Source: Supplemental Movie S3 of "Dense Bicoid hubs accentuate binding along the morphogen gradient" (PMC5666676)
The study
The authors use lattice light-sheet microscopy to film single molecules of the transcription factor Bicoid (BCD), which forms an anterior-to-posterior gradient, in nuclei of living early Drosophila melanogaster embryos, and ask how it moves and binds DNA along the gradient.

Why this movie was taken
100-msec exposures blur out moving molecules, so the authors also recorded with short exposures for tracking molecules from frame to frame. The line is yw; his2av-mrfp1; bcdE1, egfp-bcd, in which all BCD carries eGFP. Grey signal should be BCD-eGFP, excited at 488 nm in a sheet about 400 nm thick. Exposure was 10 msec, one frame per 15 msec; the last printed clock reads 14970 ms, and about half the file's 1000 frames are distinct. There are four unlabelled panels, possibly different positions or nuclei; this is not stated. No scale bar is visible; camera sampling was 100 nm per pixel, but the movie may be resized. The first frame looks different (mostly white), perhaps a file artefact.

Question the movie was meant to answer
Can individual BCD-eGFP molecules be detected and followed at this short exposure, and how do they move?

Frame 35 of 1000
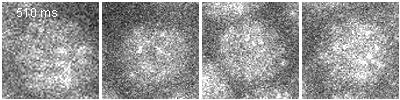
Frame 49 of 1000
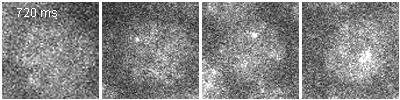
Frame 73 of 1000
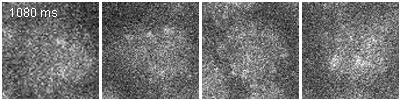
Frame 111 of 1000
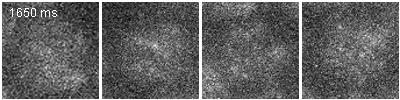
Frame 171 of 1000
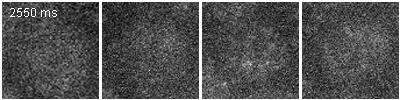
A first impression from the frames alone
Fluorescent BCD becomes regionally uneven inside nuclei and the pattern persists for seconds. About half a second in, the third nucleus's upper and lower parts have nearly equal BCD-eGFP. By the end the upper part keeps less than half of the lower part's excess over cytoplasm, while the fourth nucleus stays richer at its upper right. Individual spots last a tenth to half a second, so the regional pattern outlasts them many times over. Free BCD at a few µm²/s should mix across a nucleus within seconds. A lasting pattern therefore needs either something that holds or excludes BCD, such as chromatin territories or a nucleolus-like zone, or a steady optical or depth difference. That it develops during bleaching could mean regions differ in how fast bleached BCD is exchanged, which would make bleaching an accidental map of local BCD mobility. A chromatin cause is only a guess.

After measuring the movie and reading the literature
Bicoid signal stays uneven inside nuclei for seconds
In all four filmed fly-embryo nuclei the Bicoid signal keeps a lasting pattern of brighter and dimmer regions, much as the authors' maps of binding events already show, but it is not proved that the cause is biological rather than optical, and its apparent strengthening depends mostly on the background subtracted.

What is missing comes first. Whether chromatin holds or excludes Bicoid cannot be tested here: this movie has no histone, Zelda or free-GFP channel and no rotated embryo. The one optical check I could run partly went against a purely nuclear cause: the brightness pattern inside the nucleus is echoed in a ring just outside it in 3 of 4 nuclei, though blur and neighbouring nuclei may contribute.

What is seen is solid. In 4 of 4 nuclei the averaged late signal is uneven, 4.5-9.6 times above split-half noise. The patterns stay put, with drift under 1 px, and correlate at 0.70-0.94 between 3.6-6 s and 12-15 s. Regions chosen in one window predict contrast in the next. In Movie S1, 6 of 11 nuclei keep their own map above a different-nucleus null, including 3 of 3 posterior ones. Movie S4 is cumulative and cannot test persistence; S2 was not measured.

The reader's figures reproduce: nucleus 3's upper/lower excess over cytoplasm falls from 0.91 to 0.42. That the unevenness develops is weaker. Early frames are partly clipped, and cytoplasm need not be the zero beneath a nucleus. With two other zero levels, a clear fall from 1.2 s on remains in 1 of 4 nuclei (nucleus 3, 0.901 to 0.860 for the fitted zero), largely by 2-3.6 s; nucleus 1 moves the other way. If late signal is mostly haze, growth in the Bicoid part could still be hidden, so it is unproven rather than disproved.

A fast protein can stay uneven: turnover among persistent sites gives a steady pattern without trapped molecules, and the paper's FRAP recovers fully within about a second. I hold this as the best reading at about 50%. Shading stands at about 30%: near-constant ratios and similar maps in two panel pairs favour it, while differing gradient directions among S1 neighbours oppose it. Spot rates do not settle it.

The source paper does not map this 10-ms movie, but its 100-ms detection maps show um-scale clusters and voids, and hubs are its main claim, with reduced clustering in posterior zelda-null nuclei. Munshi and colleagues found persistent sub-micron Bicoid areas absent for NLS-GFP. What is left as new, um-scale territories that deepen on bleaching, rests on one nucleus. The pattern is real and mostly of a kind already plotted; its cause is untested here.

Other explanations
1. Optical shading, striping or local refraction, about 30%. FOR: total-signal ratio is near constant in nuclei 1, 2, 4; inside/outside angular correlation 0.53-0.62 in 3 of 4; similar maps in two panel pairs; nucleus 1 looks banded. AGAINST: gradient directions in one S1 field differ (posterior -28, -119, 77 degrees); nucleus 2 shows no outside match (0.07); nucleus 3 changes in time.
2. Bleaching as a map of local BCD exchange, the reader's extra idea, about 10%. FOR: excess over cytoplasm diverges in 4 of 4; nucleus 3 falls for both zero levels. AGAINST: 1 of 4 only; contrast does not grow consistently in 3 posterior S1 nuclei, at most 2.7% clipped early; fast, complete FRAP. CAUTION: if haze or autofluorescence dominates the late signal, a flat total ratio could still hide growth in the BCD part.
3. Tilted nucleus or slow z-motion, about 10%. FOR: z is unseen. AGAINST: drift at most 0.8 px, no visible retreat of the outline.
4. Photon noise: rejected.
5. Nucleolus-like or heterochromatin exclusion: a subtype of the best explanation, untestable without a marker.

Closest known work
Nearest: PMC5666676 (source, opened): same strain, uneven clustered detections across nuclei; differs in using 100-ms bound molecules rather than the diffuse 10-ms signal, with no discussion of half-nucleus dim zones in what I read.
PMC10942473 (Munshi preprint, opened): 30-s videos show Bcd-GFP maxima in persistent sub-micron areas, absent for NLS-GFP; 370 nm radius, against several-um zones here.
PMC6307861 (Mir 2018, opened): bulk BCD forms dynamic hubs, less persistent than Zelda's; bound BCD enriched about 2- to 4-fold in dense Zelda regions.
PMC11691696, PMC11042322, PMC12026892: seen in search only, not opened.
Left as new: only the diffuse um-scale dim zone and its possible deepening in 1 of 4 nuclei, neither established as biology.

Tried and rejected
Automatic masks merged neighbouring nuclei; replaced by hand-set ellipses. A 3-4-fold spot excess in nucleus 3 shrank to 1.3-1.8-fold with separate windows and region-specific noise and is not used. My earlier reading that S4 shows recurrence at fixed places was withdrawn: the plots are cumulative. My earlier reading that 10 of 11 S1 nuclei persist used adjacent windows without a null; with a different-nucleus null it is 6 of 11. The fitted zero lies below displayed black and absorbs read noise, so it is a bound, not a calibration. Nucleus 4's first listing was cut off in a check. No diffusion-bleaching model was run.

